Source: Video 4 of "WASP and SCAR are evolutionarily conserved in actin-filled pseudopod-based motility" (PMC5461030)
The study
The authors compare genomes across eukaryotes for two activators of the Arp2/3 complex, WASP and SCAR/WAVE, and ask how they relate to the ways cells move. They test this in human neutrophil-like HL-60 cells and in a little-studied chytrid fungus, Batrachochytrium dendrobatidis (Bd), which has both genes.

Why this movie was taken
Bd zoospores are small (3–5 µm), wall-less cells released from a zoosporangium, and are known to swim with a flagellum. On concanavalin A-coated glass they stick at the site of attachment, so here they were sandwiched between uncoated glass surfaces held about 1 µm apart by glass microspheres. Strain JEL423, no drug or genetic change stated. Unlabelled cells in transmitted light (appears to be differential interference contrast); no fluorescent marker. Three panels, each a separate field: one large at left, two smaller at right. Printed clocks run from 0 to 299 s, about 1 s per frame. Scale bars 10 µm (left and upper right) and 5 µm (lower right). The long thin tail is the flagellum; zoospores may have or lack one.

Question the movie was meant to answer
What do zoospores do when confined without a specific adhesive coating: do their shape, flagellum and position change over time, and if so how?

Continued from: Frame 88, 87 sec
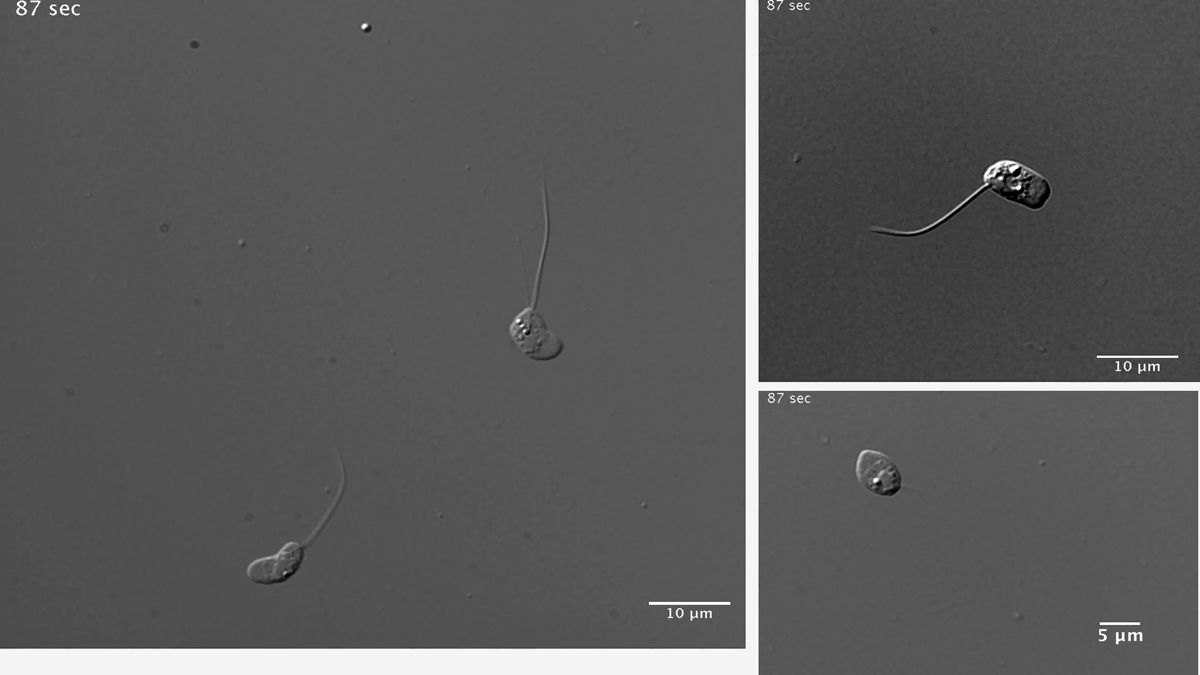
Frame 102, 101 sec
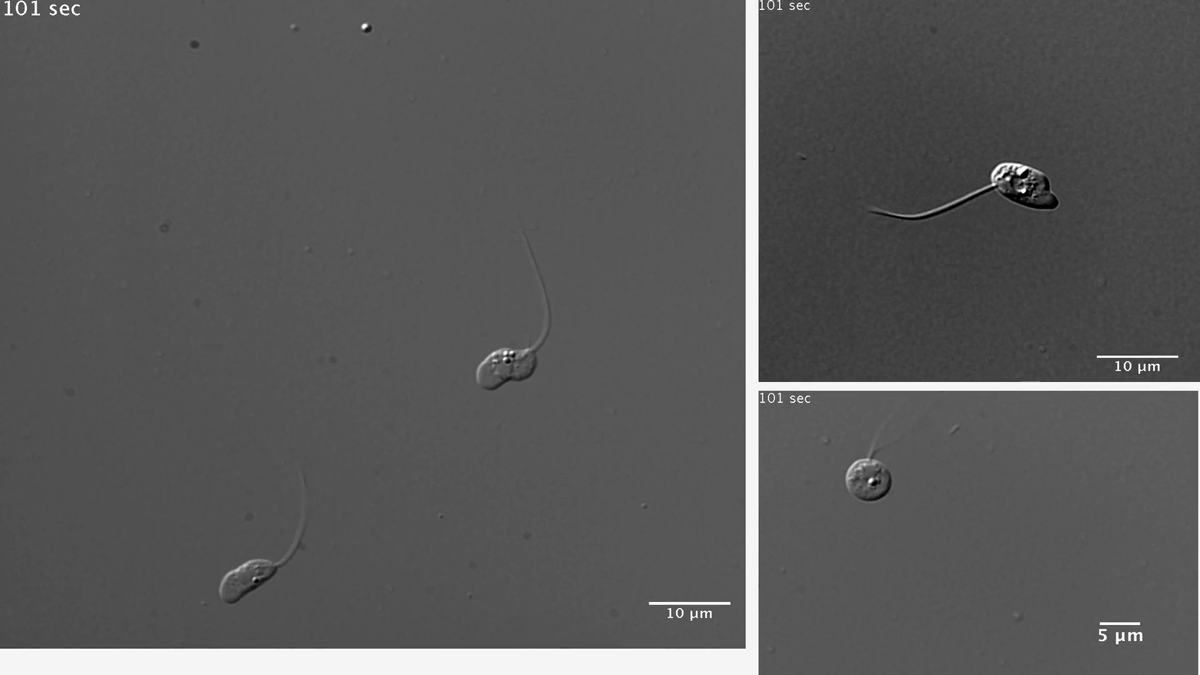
The zoospores now show that this crawling polarity can be lost as well as steered. The lower-right cell keeps a pointed front at 89 s, rounds into a smooth disc by 92 s and remains lobeless through 101 s. The flagellum stays attached on one side of this disc until about 97 s. From 98 s the flagellar base and the bright granule turn in the same direction by about 60°, so the whole body has begun to rotate rather than the flagellum alone sweeping. Rounding thus comes several seconds before turning. Protrusion has probably become even or stopped around the edge, leaving too little grip to resist the flagellum. The disc shifts only about 1.5 µm, now along the drift of loose particles in its field rather than against it.

In the large field, the upper cell rounds its old lobe by 89 s, then swings its front about 90° by 96–99 s. Its necked rear is absorbed and its base advances about 5 µm (21 µm/min). The trailing thread fades from its far end at 89–90 s, leaving a short spike at the rear by 91–93 s, as if it had released from the glass and shrunk back. The lower cell fills out its waist, lengthens and advances about 4 µm.

The upper-right cell tries one corner at 92 s and sends a narrow lobe from another by 101 s, but its base moves only about 1 µm.

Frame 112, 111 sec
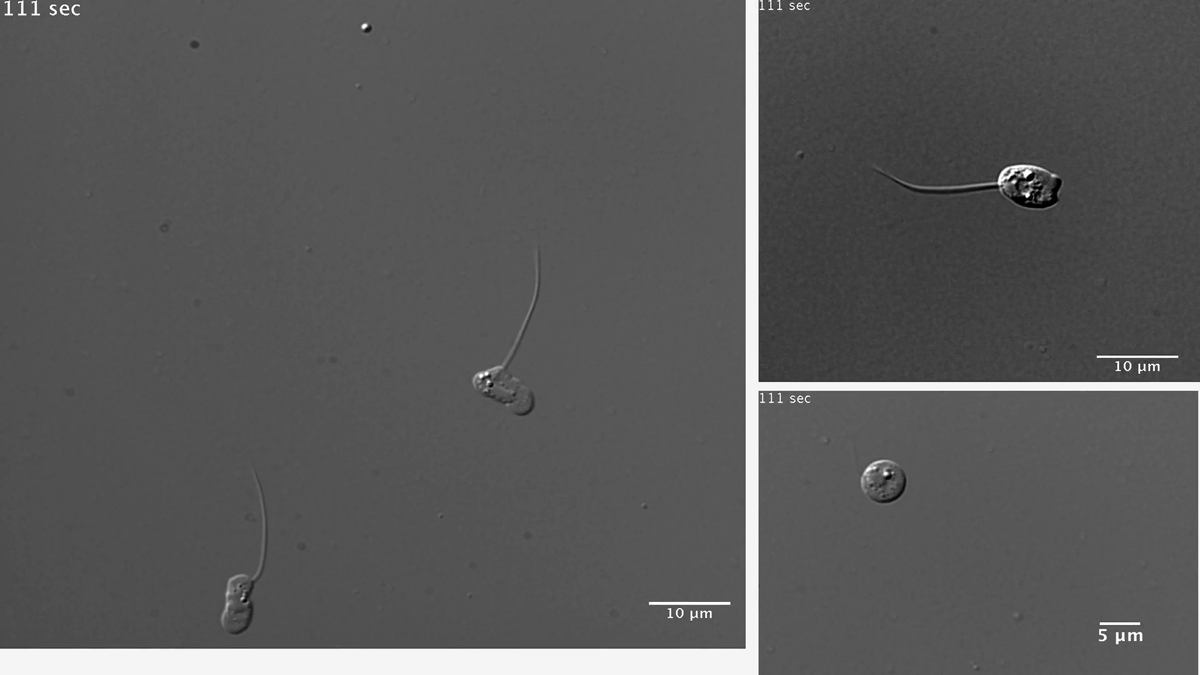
The lower-right zoospore has switched from crawling to spinning as a unit. Its flagellar base and bright granule keep roughly the same angle to each other as both circle the disc, so the whole body turns. If no turns are missed between frames, it completes a little over two turns in 10 s. The flagellum curves back behind its moving base, so its beating probably supplies the torque, and the lobeless edge and weak grip let the body rotate. It drifts only about 2 µm, so this is not effective swimming.

In the large field, the upper cell swings its front more than 90° between 103 and 109 s. Its base advances about 4.5 µm (27 µm/min), and by 111 s a smooth, round-tipped lobe stands off the granular body. The lower cell turns, travels about 3.5 µm and forms a waist. Such rounded lobes still fit blebs as well as branched actin.

The upper-right cell raises a second front corner by 104–106 s, leaving a notch between two competing protrusions. Its base moves under 1 µm.

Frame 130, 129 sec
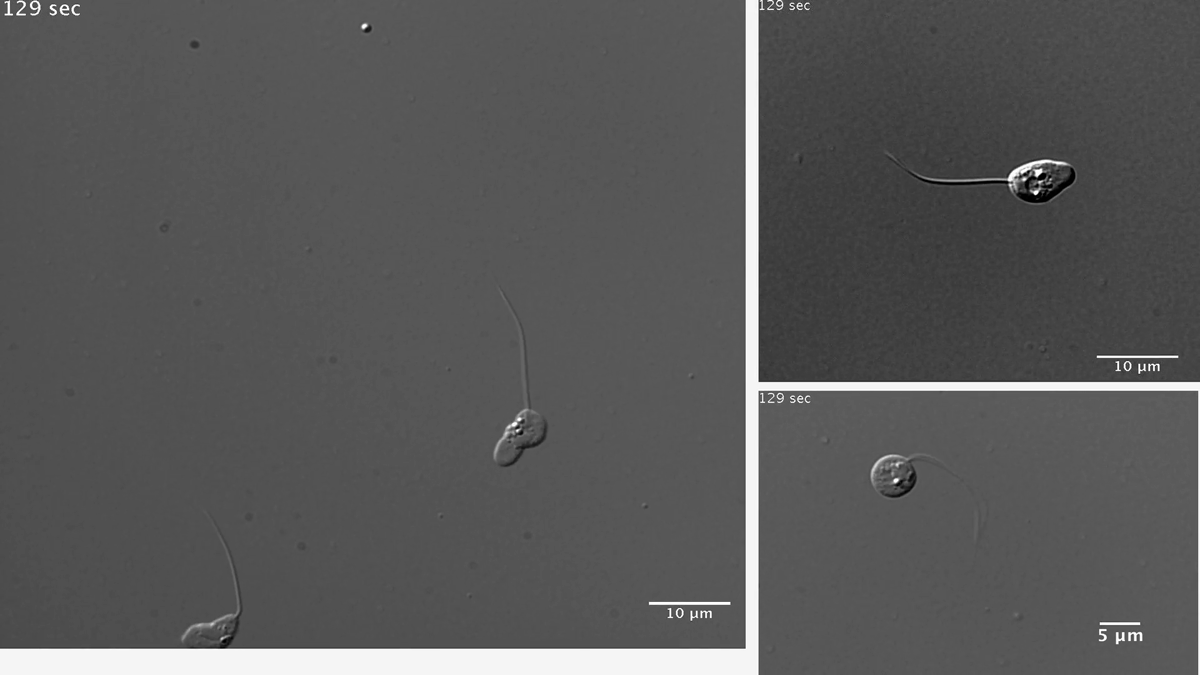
The zoospores keep two behaviours apart: polarised cells crawl, while the lobeless one spins almost in place. In the large field, the upper cell holds its heading until about 120 s, fills its lobe by 123 s, then pushes a smooth new lobe from one flank at 126 s. By 129 s that lobe leads across a waist at roughly a right angle, with the old front reduced to a shoulder. The base advances about 6 µm (20 µm/min). The lower cell also turns its front, its base moving 4–5 µm as its body passes partly out of view.

The upper-right cell settles its competition: the notch smooths away, one corner grows into a knob by 120–123 s, and this broadens into a single tapered front. Probably local actin assembly there outcompetes the other site. Its base still moves only about 1.5 µm.

The lower-right disc keeps rotating, its granule and flagellar base holding a similar angle at 123 and 129 s despite reversed positions between. It shifts just over 1 µm, so flagellar torque still yields little travel.

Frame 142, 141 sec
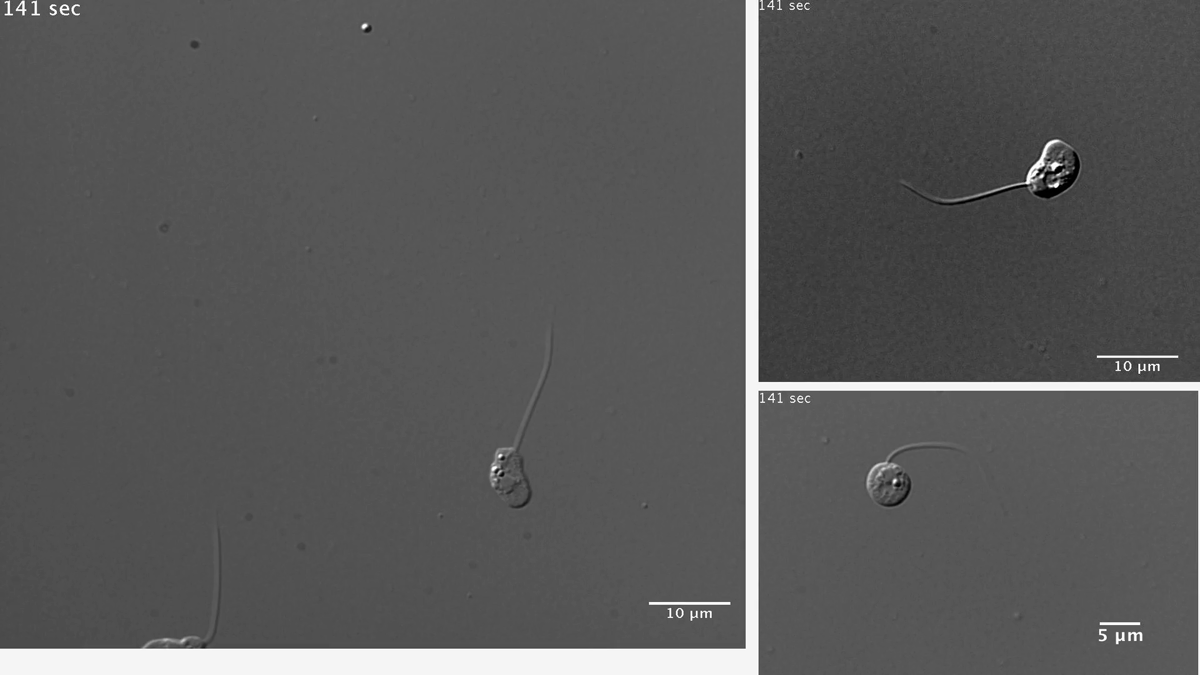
The upper-right zoospore finally couples steering to travel. Its tapered front swings through roughly 60° as one side keeps extending, and by 141 s a rounded lobe stands off the granular body. The flagellar base follows about 2.5 µm (12 µm/min), while the flagellum keeps its curve as if towed. My suggestion that this cell lacked grip or rear retraction therefore describes a temporary state. Its smooth, gradual reorientation favours continuing actin assembly, probably Arp2/3-branched, over sudden blebs.

In the large field, the upper cell absorbs its old shoulder by 135 s, lengthens, shortens again by 139 s, then sends a lobe to the other side. Its base advances about 5 µm (25 µm/min). The lower cell's base keeps a similar pace as its body leaves view.

The lower-right disc repeats the same orientation at 129 and 135 s, about one turn per 6 s if none are missed. Its flagellum consistently curves back behind the moving base, fitting off-axis flagellar thrust that spins the cell while it drifts only about 1 µm.

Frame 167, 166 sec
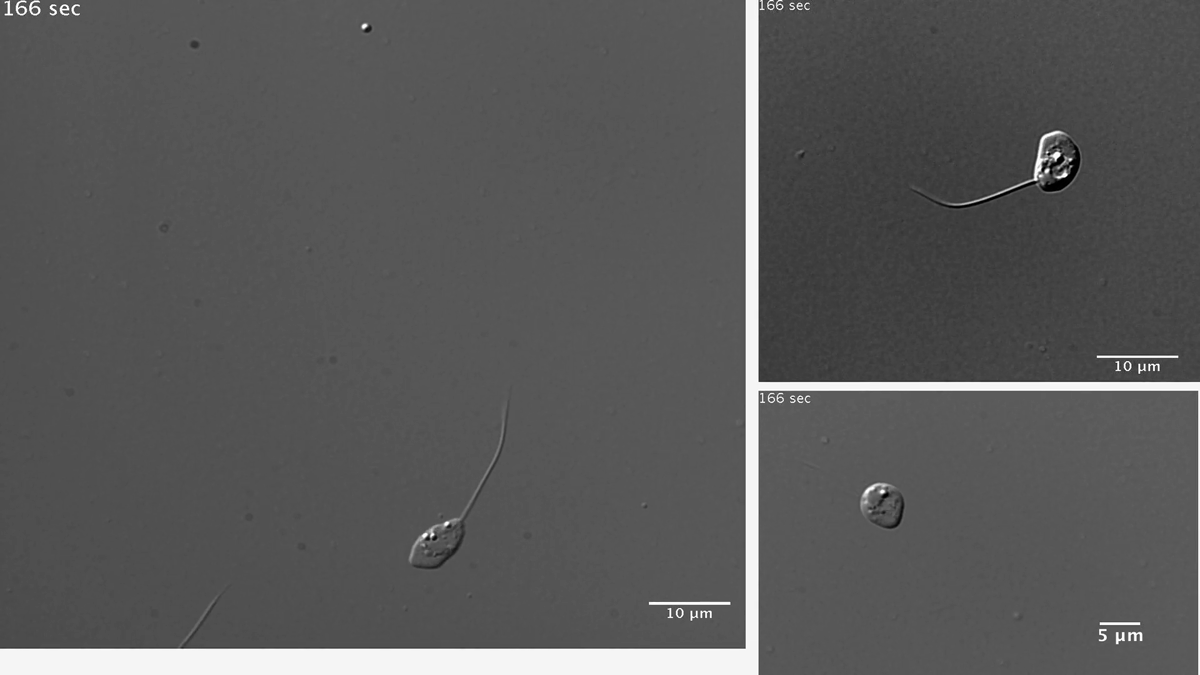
The lower-right zoospore stops spinning in this interval. It still makes about one turn up to 146 s, then its flagellar base and bright granule turn only about 90° over the next 20 s, while the disc becomes a blunt oval with a slightly pointed end opposite the flagellum. Its flagellum still beats at 150–157 s, so rotation has not stopped for want of beating; the new front has probably given the cell grip against the glass. It drifts about 3 µm, partly toward that front and roughly along the drift of loose particles in its field.

The crawler in the large field shows that frequent turns need not slow travel. It absorbs its old lobe by 145 s, and by 149 s a narrow, smooth lobe juts out nearly at right angles. Contents fill this lobe by 154 s, then the front swings aside at 158 s and back by 162–166 s. The flagellar base still advances about 11 µm (26 µm/min), so rear retraction probably runs continuously while the site of protrusion shifts. The other crawler's body has left view, with only part of its flagellum remaining.

The upper-right cell uncouples again: it tries an angular front at 154–156 s, a pointed lobe at 162 s and a broad one by 166 s, while its base moves just over 1 µm. A small knob stays on its rear flank until about 155 s, perhaps membrane left by incomplete retraction.

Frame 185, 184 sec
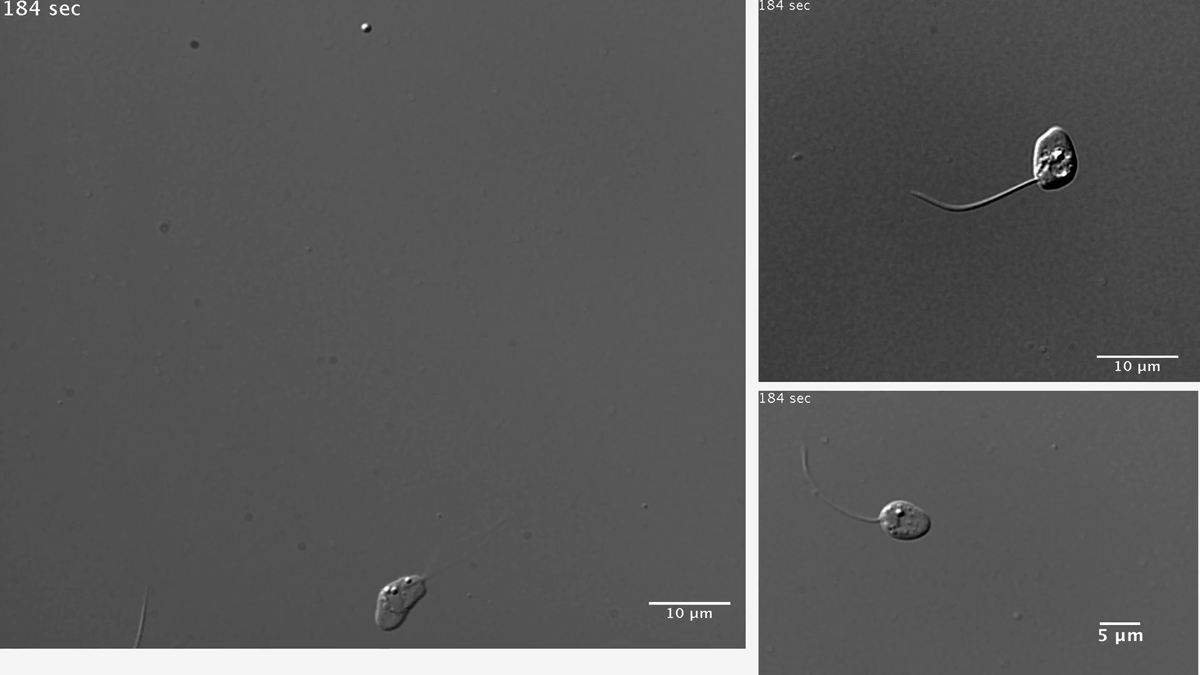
The lower-right zoospore holds its regained front-rear axis and begins to travel along it. From 169 s its flagellar base and bright granule stay on one side, and by 181–184 s the body has become an oval extending away from the flagellum, having shifted about 3 µm (10 µm/min). The flagellum still alternates between straight, curved and blurred, so beating alone does not dictate spinning. Renewed protrusion, probably actin-driven, may be what grips the glass and resists the torque. Flagellar thrust and the flow could also contribute to this slow advance, since loose particles in this field drift roughly the same way; the spinning disc in the same field was carried much less, however.

In the large field, the remaining crawler narrows behind its front by 172 s, swings it sideways at 178–181 s, then turns back with a bent, smooth lobe by 184 s. Its base advances about 9 µm (29 µm/min), so retraction keeps pace with steering.

The upper-right cell forms a broad, angular front at 169–175 s that narrows into a tapered lobe, while its base moves under 1 µm. Protrusion there is still poorly coupled to travel.

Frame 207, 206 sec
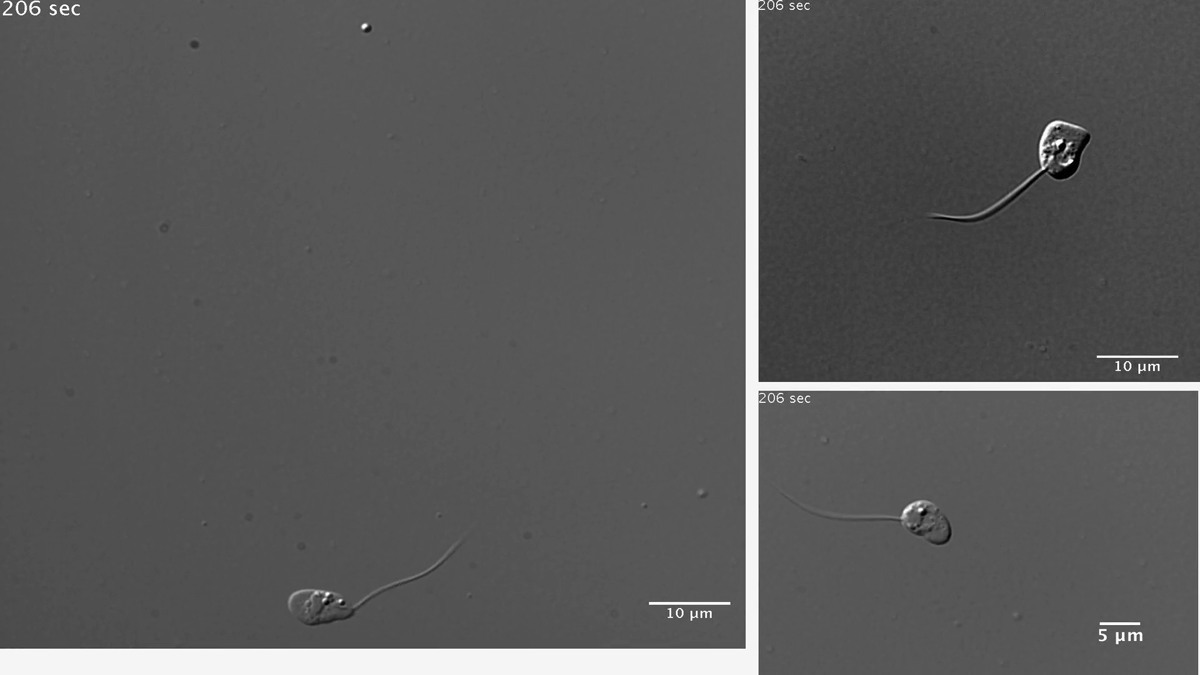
The lower-right zoospore has recovered full crawling polarity. It stays a compact oval until about 199 s. By 206 s a smooth lobe stands off its granular body at an angle, across a waist, as before it began spinning. Its flagellar base advances nearly 3 µm (8 µm/min), the flagellum trailing without spinning the body. Loose particles drift roughly the same way, so flow may help. The recovery supports the idea that renewed protrusion, probably actin-driven, restores grip, and shows that rounding was reversible rather than damage or the start of encystment.

In the large field, the remaining crawler swings its front sideways by 191 s and pushes out a flank lobe by 195 s, which is smooth and waisted at 199 s. Contents enter the lobe by 202 s, leaving an elongated body with granules behind. Its base advances about 10 µm (27 µm/min). Its flagellum is doubled and blurred at 185–189 s, then at 196 s loops right round past the new front and is straight behind the cell again a second later. Only active, probably dynein-driven bending could do this, yet the lobe keeps growing and the cell keeps its pace, so the beat does not steer it.

The upper-right cell keeps a pointed front until 195 s, then broadens it and extends one corner, while its base moves only about 1.5 µm.

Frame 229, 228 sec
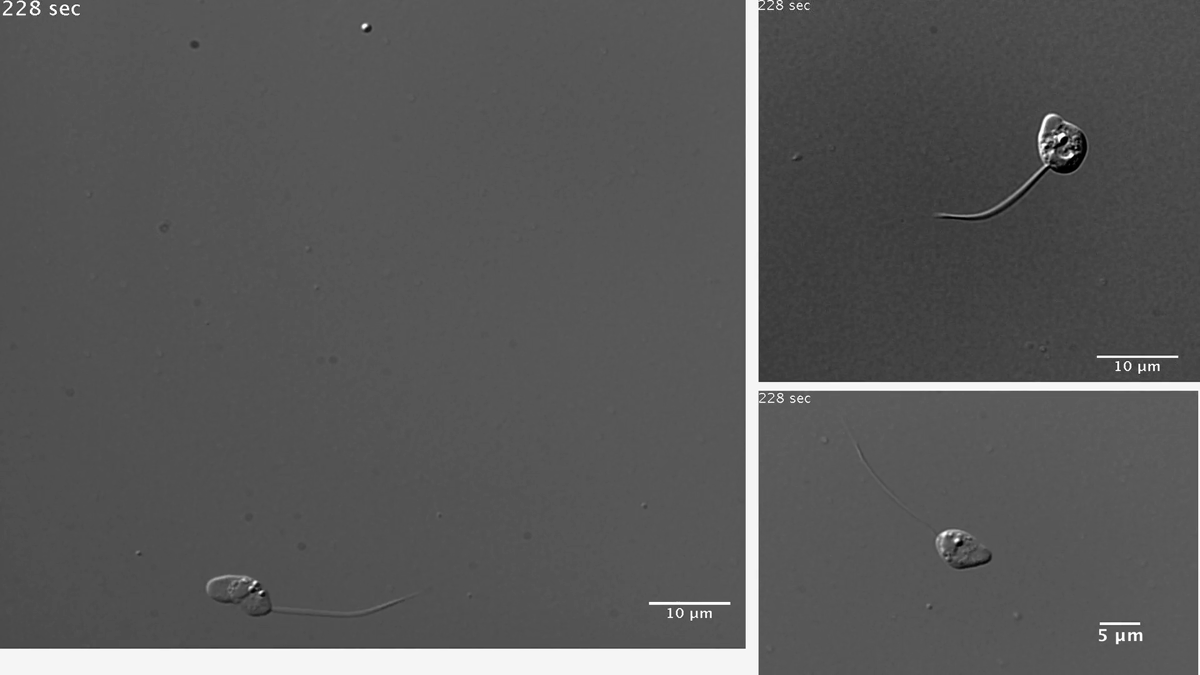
The zoospores keep crawling by pushing out a lobe and then drawing the rear after it. In the large field, the crawler lengthens by 217 s, then raises a smooth flank lobe nearly at right angles at 220–224 s. By 228 s that lobe has enlarged and swung back toward the original direction, with bright granules gathered at the waist. Probably rear contraction is squeezing contents through this neck as protrusion enlarges the front. The flagellar base advances about 10 µm overall (28 µm/min), but unevenly: the cell drops to about half speed, near 18 µm/min, while the flank lobe grows, then exceeds 35 µm/min as contents enter it. Travel therefore pauses partly while the new front forms.

The lower-right cell absorbs its lobe into a smooth oval, then forms a pointed one to the side by 228 s. Its base advances nearly 5 µm (13 µm/min), faster than just after spinning, and the flagellum swings about 45° behind it. Loose particles there drift roughly the same way, so flow may contribute.

The upper-right cell trades one front corner for a rounded lobe at the opposite corner, with under 1 µm of travel. Its flagellum keeps its curve, so this reshaping needs no visible beating.

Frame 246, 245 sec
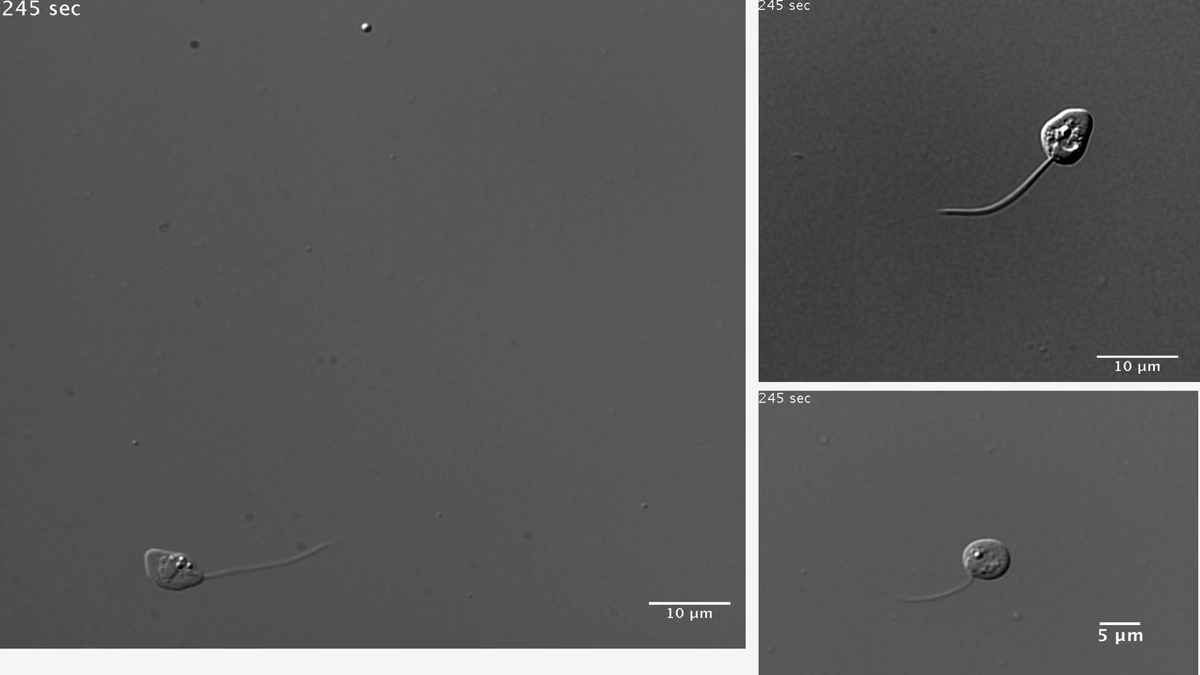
The lower-right zoospore is losing its crawling polarity again, repeating the loss that preceded its earlier spinning. Its pointed lobe swings round by 231–234 s, blunts into an oval by 236–239 s and disappears into a nearly round disc by 245 s, while the body shifts about 3 µm. The flagellar base ends up on another side of the body, but the bright granule turns less, so sustained spinning is not yet established. Localised protrusion has probably stopped or spread evenly around the edge, weakening grip.

In the large field, the crawler fills its lobe by 231 s, sends a smooth, waisted one from its flank at 236 s, then broadens its front by 242–245 s. Its base advances about 9 µm (32 µm/min), so retraction again keeps pace with steering.

The upper-right cell absorbs its rounded lobe as the opposite corner grows from 234 s, then merges this into a smooth, broad front. Its base and flagellum move together by only about 1 µm, the flagellum keeping its curve as if towed.

